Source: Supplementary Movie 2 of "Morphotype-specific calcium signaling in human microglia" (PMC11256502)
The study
The authors culture slices of human cortex, removed during tumour or epilepsy surgery, in human cerebrospinal fluid. They label microglia with a microRNA-9-regulated lentivirus carrying a calcium indicator and film ongoing calcium signals in cells of different shapes by two-photon microscopy.

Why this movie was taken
It shows one living microglial cell with several structures resembling phagocytic cups on its processes; no stimulus is mentioned. The cell expresses mCyRFP1-CaNeon: CaNeon (green) brightens when calcium rises, while mCyRFP1 (red) is the reference fluorophore; the two channels are overlaid. Single panel. Each channel is an average projection of 9 images (16-24 µm, 1 µm steps). One frame every 4.94 s, 200 frames; the printed clock runs from 00:00 to 16:21 min. Scale bar 10 µm. Orange arrowheads and an arrow, added by the authors, mark places to watch around cups. The cell's shape class and the patient are not stated for this movie.

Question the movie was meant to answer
What do calcium and the cell's cups and processes do over about 16 min, and where in the cell does any calcium change occur?

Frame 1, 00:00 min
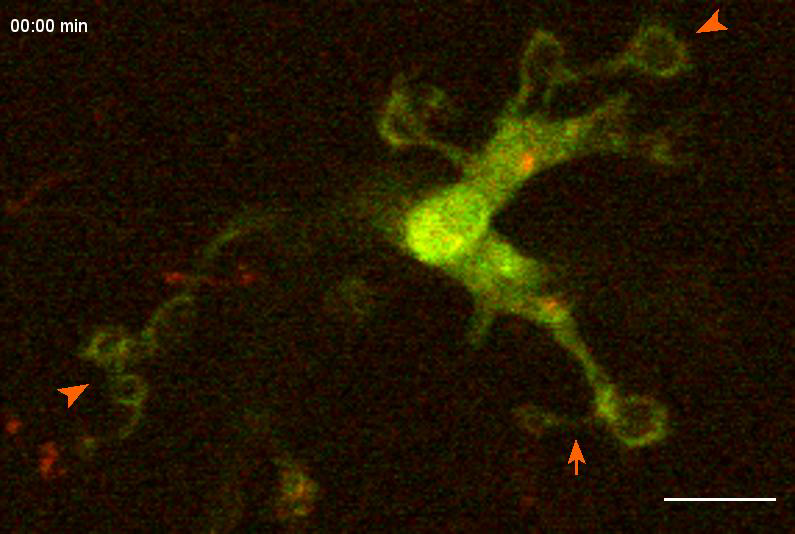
This microglial cell, a resident macrophage of human cortex, surveys its surroundings with motile processes whose tips can spread into cups. In phagocytes generally, actin drives the membrane around a target, and the cup then either seals into a phagosome or reopens. Calcium can enter through channels or be released from the endoplasmic reticulum, often downstream of purinergic receptors, and may stay in one process or spread through the cell. With no stimulus mentioned, the movie asks whether spontaneous calcium changes accompany cup remodelling, and whether they arise in cups, processes or soma.

At the start, the cell has a compact soma, two thick trunks and thinner branches, several ending in ring-like cups about 3–5 µm across. A smaller cup, just under 3 µm across, sits at the arrow on a thin stalk beside the lower-trunk cup, and a long, slender process carries another group of cups far from the soma. Their darker interiors exclude the cytosolic indicator, so they could hold unlabelled material or merely fluid; one plane-averaged view cannot show whether they are sealed. CaNeon and mCyRFP1 are both strongest in the soma, where thicker cytoplasm contributes, so this is not yet evidence of raised calcium. The cups have about the same balance of the two signals as the soma and trunks, so no calcium hotspot stands out. Small mCyRFP1-channel-rich spots in the trunks are probably lysosomes or autofluorescent lipofuscin.

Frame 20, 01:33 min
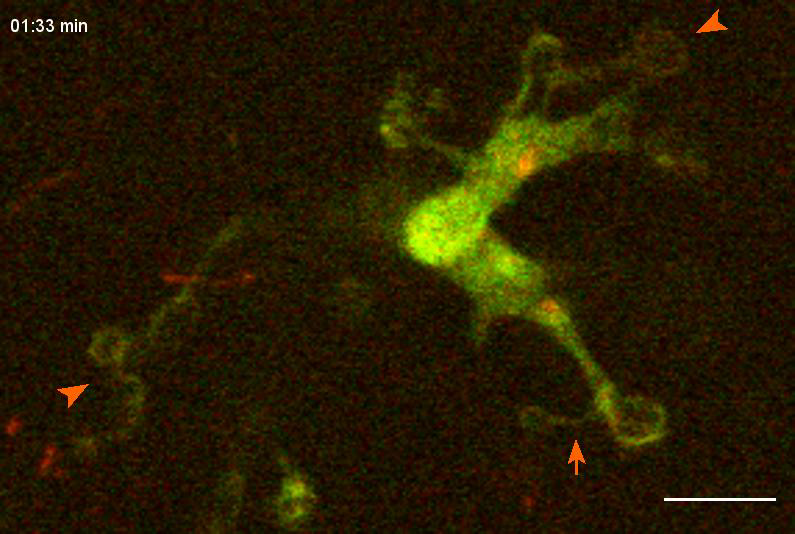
The microglial cell's calcium is changing locally in its processes rather than cell-wide. In the arrowheaded cup beyond the upper trunk, CaNeon falls progressively from about 00:20, reaching the halfway point near 01:00, and the outer part of its stalk follows. The mCyRFP1 ring stays complete, so falling calcium explains this better than loss of the cup. The distant group brightens slightly to about 00:30 and then also turns down, passing halfway near 01:23, some 25 s after the upper cup. Both therefore began in a higher-calcium state than they now have. Extrusion by membrane pumps or reuptake into stores could explain the decline. The soma and trunks hold a steady balance of the two signals, so no wave reaches them.

Remodelling is also local: the cup nearest the soma on the upper side keeps its curved rim but partly fills in, the outermost tip of the upper trunk extends outward, and in the distant group the round cup persists while its lower partner begins to lose an inner loop. The cup on the lower trunk and the small stalked cup at the arrow persist at a steady balance, so cup presence alone does not dictate calcium level. A separate ring-bearing structure below brightens sharply in CaNeon, peaking near 01:25, but its connection to this cell is not visible.

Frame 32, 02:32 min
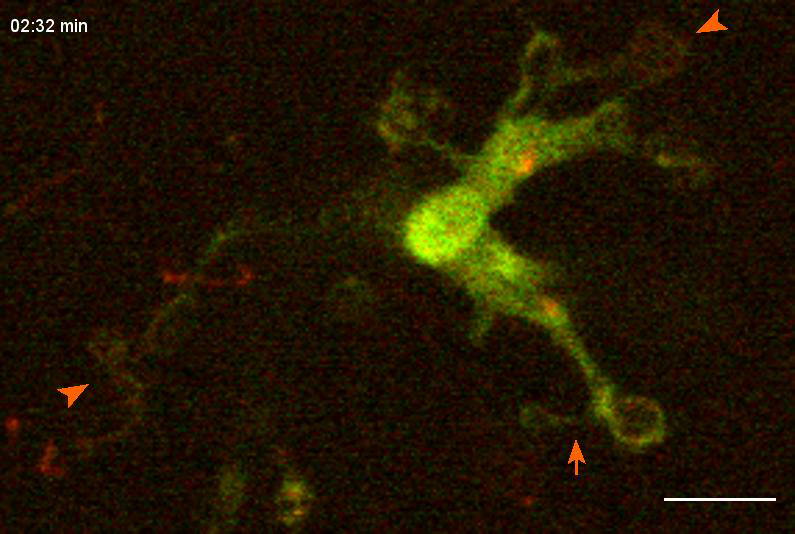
The microglial cell's second arrowheaded cup group, far out on the slender process, completes its fall into a low-calcium state, following the first. CaNeon drains steadily and levels off by about 02:20 in the round cup, the lower arc and its free end together. The round cup keeps a closed mCyRFP1 ring, while the lower partner's inner loop opens, leaving a single arc. The upper arrowheaded cup also stays ringed but reaches its lowest CaNeon near 02:00, so calcium can stay low without the cup disappearing.

The fall is graded along each process. In the upper cup the CaNeon-to-mCyRFP1 balance drops to less than half, its outer stalk drops less, and the stalk base and a neighbouring loop hardly change. The slender process likewise falls partway near the cups and stays steady toward the soma. The signal is therefore controlled in the outer process and fades before the trunk; diffusion along a thin process would give such a gradient, though local channels and pumps could too. The lower-trunk cup and the stalked cup at the arrow keep their shape and balance. The separate structure below loses its earlier CaNeon gain, consistent with a transient rise, although it also changes shape.

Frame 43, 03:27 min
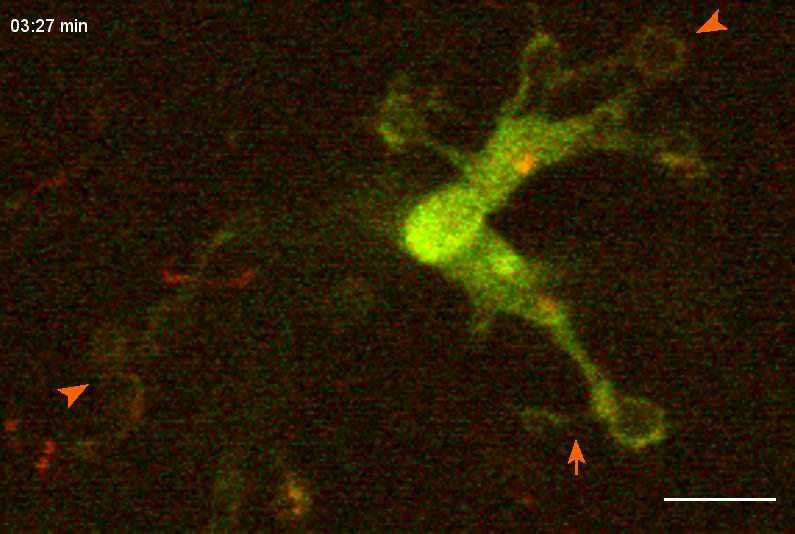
The microglial cell holds both cup groups near their lowest calcium while it continues to reshape individual processes. The upper arrowheaded cup keeps a complete ring to 03:27 yet stays CaNeon-poor relative to mCyRFP1, so a cup can persist unchanged in outline at low calcium. The distant group likewise stays low: its round cup is still closed and its lower member is an open, mCyRFP1-rich arc.

The broad end of the upper trunk gradually thins into narrower branches, and its outermost tip lengthens beyond a bright knob. From about 03:07 a fine extension also appears beyond the neighbouring loop, though it may not belong to this cell. This probably reflects local actin turnover, with membrane withdrawn in one place and protruded in another. At the arrow, the small cup is still an almost closed ring on its thin stalk, but it now sits slightly nearer the parent process: its far edge is about 6.5 µm away, against 7 µm at the start. The lower-trunk cup persists. No sustained CaNeon rise accompanies these changes, and the soma stays steady, so remodelling again proceeds without a visible cell-wide signal.

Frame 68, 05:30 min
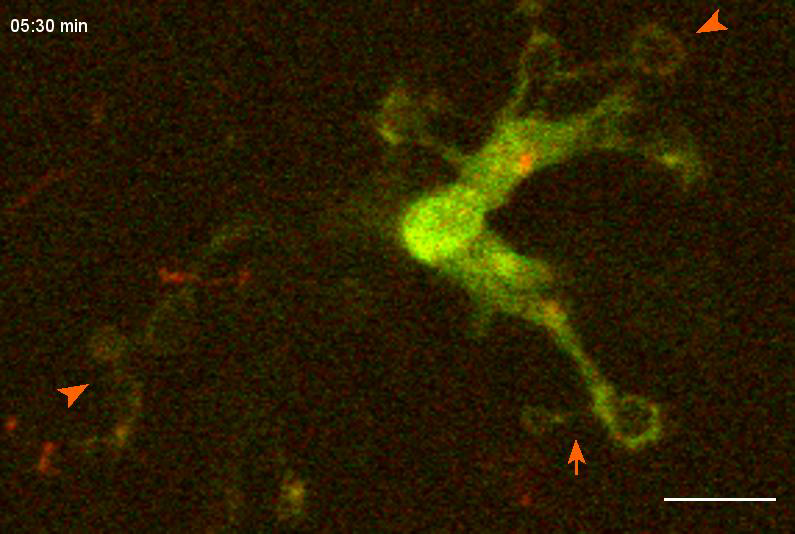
The microglial cell starts to restore calcium slowly in its upper arrowheaded cup while the soma and trunks stay steady. From about 03:15 the cup's CaNeon creeps up relative to mCyRFP1, but by 05:30 it has regained only about a third of what it lost. The distant arc shows a fainter shift the same way, with a bright swelling in its lower rim that appears in both reporters and so probably holds more cytoplasm. Such a slow climb suggests a gradual change in the balance of calcium entry and removal rather than an abrupt release.

The outermost tip of the upper trunk spreads from a single finger into two curved lobes around a bright knob, probably by actin-driven membrane extension, and no target is visible to show that it is engulfing anything. It shows no clear CaNeon flash, so cup-like spreading does not seem to require a large local calcium rise, although small or brief signals could be lost in such dim processes. The small stalked cup at the arrow remains a ring while its stalk fades and a knob persists at its neck, and its balance stays steady. The round distant cup, and the larger oval loop along the slender process, keep their outlines. The lower-trunk cup tightens into a rounder ring.

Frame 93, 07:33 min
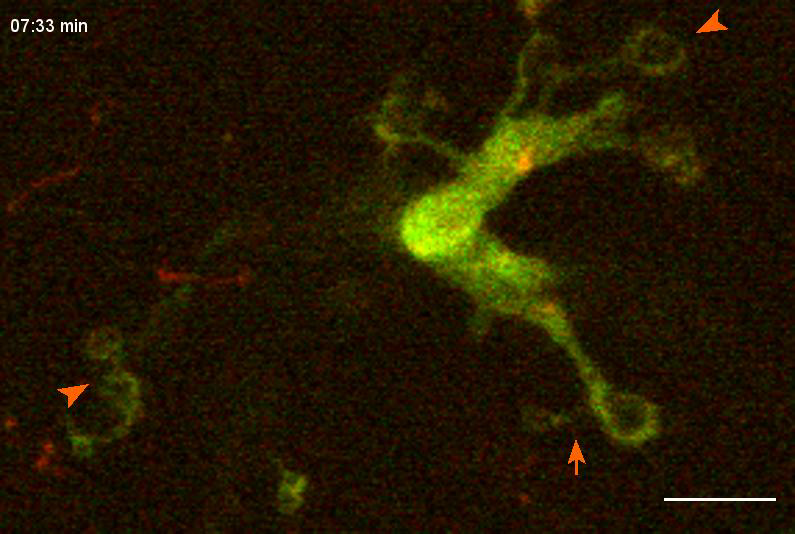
The microglial cell regains calcium in both arrowheaded cup groups, again within processes and not cell-wide. The upper cup leads: its CaNeon climbs steeply from about 05:35, passes halfway near 05:55, peaks around 06:40–07:00 at about the balance of the soma and trunks, and is already falling by 07:33. The distant group climbs some 25 s later, peaks at about 07:10–07:20 and is still high at 07:33. Its lower, mCyRFP1-rich arc now encloses most of a ring about 7 µm across, with a second loop inside its upper part. Because the balance of the two signals shifts, returning calcium is more likely than refocusing alone. The brighter reporter may also reveal rim that was already there, so rim growth and calcium rise cannot be separated.

The soma and trunks stay steady, leaving no sign of a wave travelling outward; local entry or store release is a plausible source. Not every tip joins in: the lobed outer tip of the upper trunk loses CaNeon relative to mCyRFP1 while the two cups are at their peak, which argues against one uniform cue reaching the whole cell. The small stalked cup at the arrow creeps on toward its parent process, now about 6 µm from edge to edge, at a steady balance. The lower-trunk cup persists.

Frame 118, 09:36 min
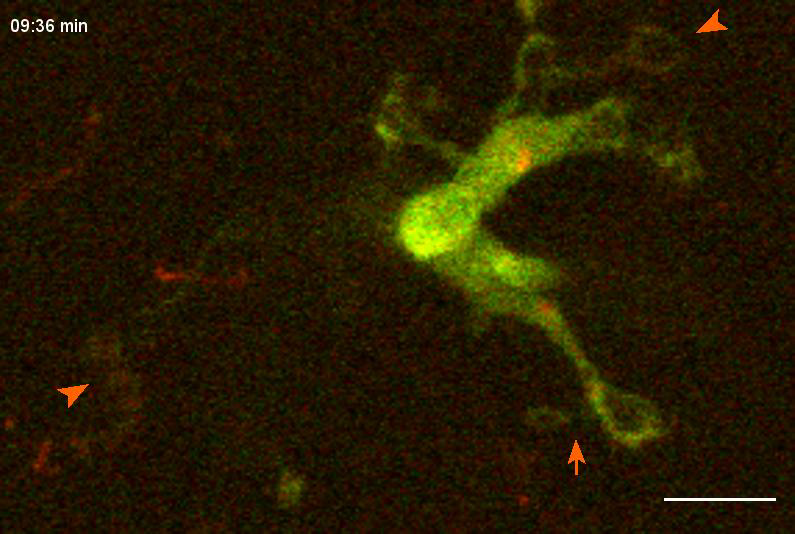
The microglial cell ends the calcium elevation in its two arrowheaded cup groups, completing a rise and fall confined to the periphery. The upper cup passes its halfway point near 07:39 and is low by about 08:35; the distant group follows near 08:08 and is low by about 08:55. Both keep mCyRFP1 outlines to 09:36, so falling calcium explains this better than cup loss. Each elevation lasted about 1.75 min at half height, and this second decline in both places supports reversible, repeated signalling. Pumps or store uptake probably clear the calcium. The two groups, on separate processes, fall in the same order and with nearly the same delay as before, which hints at a shared influence but could be chance, because the soma and trunks stay steady. As in the first fall, the stalk base and the neighbouring loop hardly change.

The outer tip of the upper trunk does the opposite and regains CaNeon by about 09:20. The trunk's end splays into a small, open cup-like fork, the lower-trunk cup stretches into an angular teardrop, and the oval loop along the slender process narrows. At the arrow, the small cup lengthens toward its parent process and its neck knob fades as the stalk shortens, so the cup is probably being drawn in, without a calcium flash.

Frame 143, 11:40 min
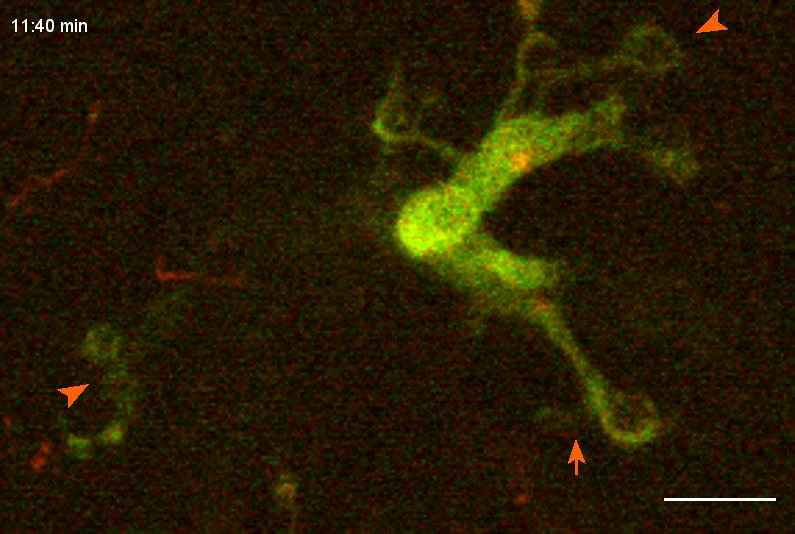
The microglial cell raises calcium again in both arrowheaded cup groups, a second recovery that strengthens the case for repeated, reversible signalling in the periphery. The upper cup gains CaNeon relative to mCyRFP1 gradually from about 09:40. The distant group follows from about 10:00 and then steepens, and both pass halfway at about 11:00–11:15, so this time they climb almost together. By 11:40 the distant round cup and arc again reach about the same balance as the trunks. Two bright patches at the arc's free end stand out in both reporters, even before the rise, so they are probably swellings holding more cytoplasm rather than calcium hotspots. The low period was shorter than the first, so the timing looks irregular. With the soma and trunks still steady, local entry or store release remains plausible; the near-joint recovery again hints at a shared influence, but does not prove one.

Remodelling continues without a clear flash elsewhere: the cup nearest the soma thickens along its base while its far rim thins, and the lower-trunk cup rounds up again. At the arrow, the small cup flattens into a narrow loop whose far edge is now about 5.5 µm from the parent process, against 7 µm at the start. Its balance stays steady, so this slow withdrawal does not need a lasting calcium rise.

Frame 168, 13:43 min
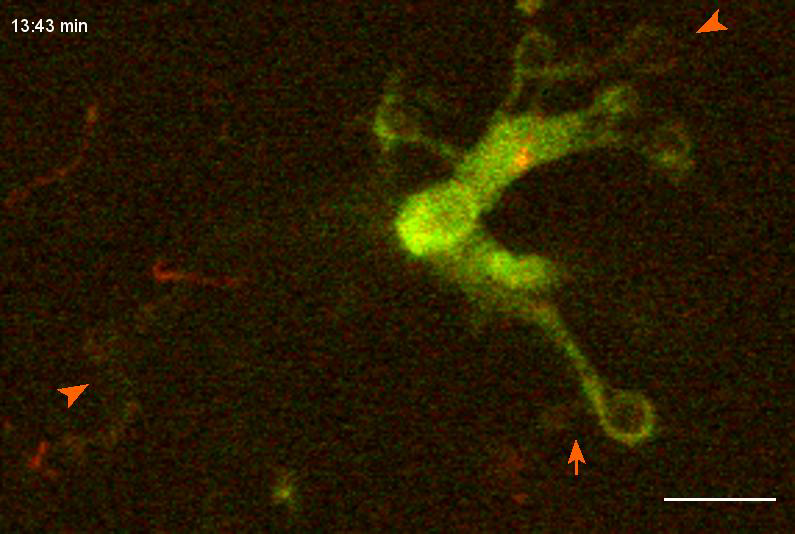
The microglial cell ends its latest calcium elevation in both arrowheaded cup groups, giving each a third decline with no matching change in soma or trunks. The order now differs: the distant group passes its halfway point near 12:45, while the upper cup holds its CaNeon longer and passes halfway near 13:10, some 25 s later. Each process therefore probably clears calcium on its own schedule, which weakens the earlier hint of a fixed order but leaves a loosely shared influence possible. The upper cup keeps a closed, mCyRFP1-richer ring, so calcium loss rather than cup loss explains its dimming. It also falls less far than before.

Elsewhere, tips reshape without a clear flash. The upper trunk's forked end gathers into a compact, knobbed tip after one prong withdraws, the outer tip keeps faint curved rims around its knob in an incomplete ring, and the lower-trunk cup smooths into a round ring. Local actin remodelling probably drives this; no engulfed target is visible. At the arrow, the small flattened cup is now about 5 µm from its far edge to the parent process and almost touches it, continuing its slow withdrawal at a steady balance.

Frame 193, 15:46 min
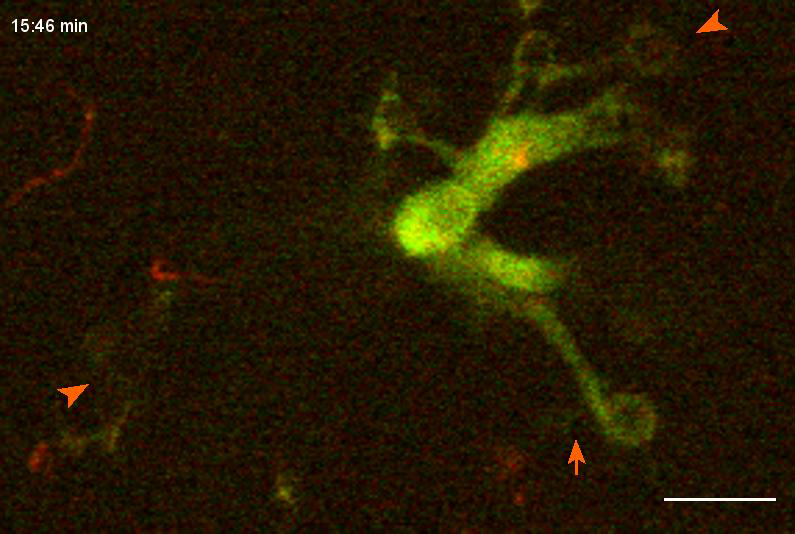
The microglial cell begins another slow calcium recovery in its periphery. In the distant group, the lower arc shifts toward CaNeon from about 14:30, so that by 15:46 its balance with mCyRFP1 has risen by more than half from its low, though it is still well short of earlier peaks. The upper arrowheaded cup, a closed ring throughout, also drifts modestly upward after about 14:20. Both are dim, so the rise is likely rather than certain, but it resembles the gradual starts of earlier recoveries. The soma and trunks stay steady, giving no sign of a signal spreading from the centre.

The lower-trunk cup, a crisp ring for about 14 min, now changes most. From about 14:20 its rim dims and its dark interior fills in, leaving a lacy, more even disc by 15:46, while the balance of its two signals barely shifts. The cup may be closing over, tilting or moving in depth; a calcium fall would not fill the interior, and completed uptake cannot be shown. The outer tip of the upper trunk thickens into a compact knob with a small loop, and the trunk's end spreads again into a fork. At the arrow, the small flattened loop now lies about 4.7 µm from far edge to parent process, against 7 µm at the start, and its approach slows.

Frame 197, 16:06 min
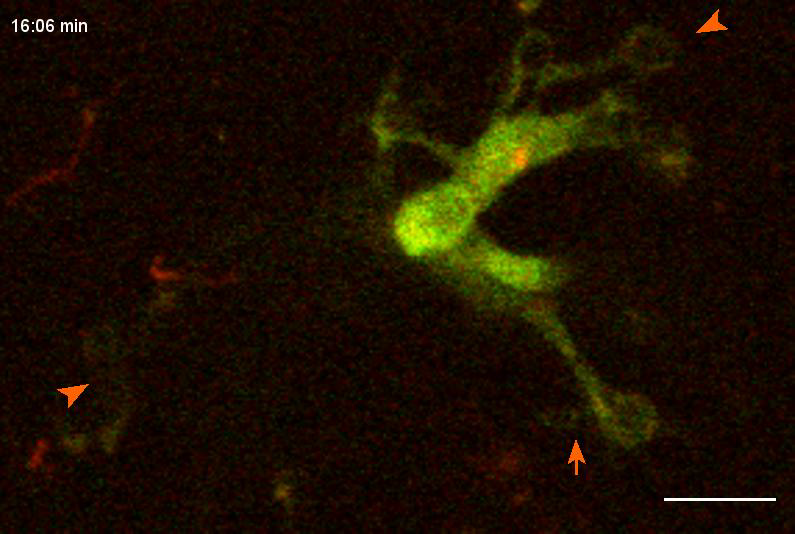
The microglial cell continues its slow peripheral calcium recovery without a flash, and its soma and trunks keep a steady balance of CaNeon and mCyRFP1. The upper arrowheaded cup gains a little more CaNeon relative to mCyRFP1, and the distant arc, still two faint patches joined by a dim rim, holds its earlier gain. The steps are small over these 20 s and the background darkens at 16:06, so they extend the preceding trend rather than mark a new event. The soma's unchanged balance through the dark frames makes a display artefact less likely to be the whole explanation.

The lower-trunk cup stays a dim, filled-in disc rather than a crisp ring, so the change that began near 14:20 has not reversed. A faint flattened loop remains at the arrow, close against the parent process, and the outer tip of the upper trunk stays a compact knob. These structures show no lasting calcium change, so the clearest calcium changes still lie in the two arrowheaded groups and are not consistently tied to cup shape.

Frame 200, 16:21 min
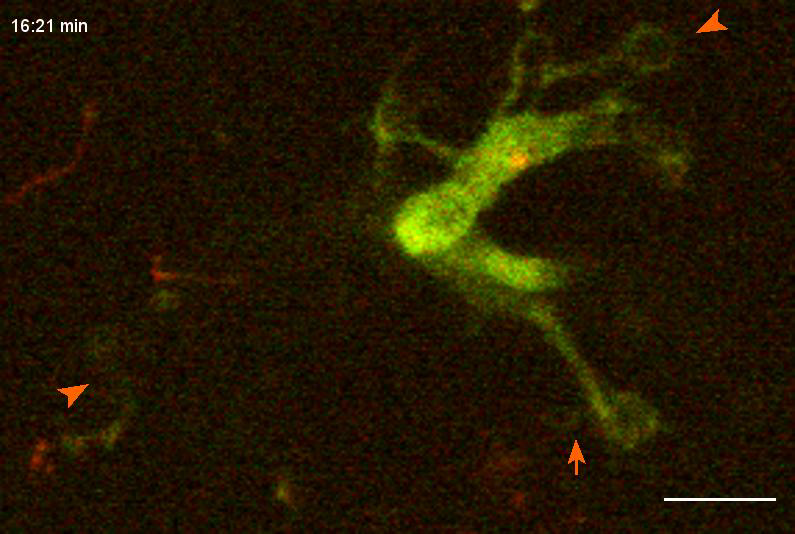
The microglial cell ends the movie with a slow calcium recovery still under way in its periphery and no clear flash, while its soma and trunks keep a steady balance of CaNeon and mCyRFP1. In the distant group, the two lower patches lie on a thin, continuous arc that is CaNeon-richer than at its last low, and the upper arrowheaded cup, still ringed, has also gained some CaNeon. The recording stops too soon to show whether these become full elevations, and the abrupt background changes in these last frames make any single frame unreliable. The lower-trunk cup remains a dim, filled-in disc, and the small loop at the arrow stays close to its parent process.

Over 16 min, calcium rises and falls repeatedly in peripheral cups and the outer parts of their processes without visibly involving the soma. Other cups change shape at a steady balance: one is slowly drawn toward its parent process and another fills in late. Calcium therefore probably modulates cups or runs in parallel with their remodelling, but neither its source nor completed engulfment is shown.

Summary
This human microglial cell raises and lowers calcium repeatedly within two groups of process-tip cups while reshaping other tips, probably through local actin turnover. The upper arrowheaded cup starts high and falls by half near 01:00; the distant group follows near 01:23, and both are low by about 02:20. CaNeon recovers steeply in the upper cup near 05:55 and in the distant group about 25 s later, then falls by half at 07:39 and 08:08. A third rise passes halfway at 11:00–11:15 and ends at about 12:45 (distant) and 13:10 (upper). A slow, incomplete recovery is under way at 16:21. Soma and trunks keep a constant balance of the two reporters. Pumps or store uptake probably clear the calcium, but its source is unknown.

Other cups remodel at a steady balance. The small stalked cup at the arrow is present from the start and is gradually drawn toward its parent process; the distance from its far edge shrinks from 7 to about 4.8 µm. The lower-trunk cup stays a ring until about 14:20, then fills in. No engulfment is visible.

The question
The movie answers much of it. Calcium changes lie in the cups and outer process segments: the CaNeon-to-mCyRFP1 balance more than halves in a cup, changes less along its stalk, and hardly at all at the stalk base. In awake mice too, microglial calcium events lie mostly in processes and tend to stay local, apparently limited by branch points (PMC12772526). Cup shape does not track calcium: the upper cup keeps its ring through every rise and fall, and the arrow cup withdraws without a clear flash. At their peaks the cups only match the balance of the soma, so uncalibrated signals cannot tell transients above rest from dips below it. Where each signal starts, what causes it, and whether cups seal remain open; dim processes, movement in depth and plane averaging limit all three.

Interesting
First, two cup groups on separate processes change calcium nearly together, the upper leading by about 25 s until the last fall, which reverses the order. They may share an extracellular cue, such as ATP, or coincide by chance. The upper trunk's outer tip dips while they peak, which argues against a uniform cue. Confidence is low with three cycles in one cell. Ratio traces from many cells, with and without purinergic blockers, would test this.

Second, the arrow cup moves toward its parent process at roughly 0.15 µm/min as its stalk shortens and its ring flattens. It may be hauling in a captured target or simply retracting. The movement is fairly certain; its purpose is not. Labelled debris and a myosin II inhibitor would help separate these.

Third, the lower-trunk cup stays open-looking for about 14 min and then fills in without a clear calcium change. In other phagocytes, local calcium at capture sites coordinates actin remodelling (PMC10399989), so this could be late closure, or the cup tilting or shifting in depth. Confidence is low. Unprojected stacks, labelled synaptic material and an actin reporter could distinguish these.

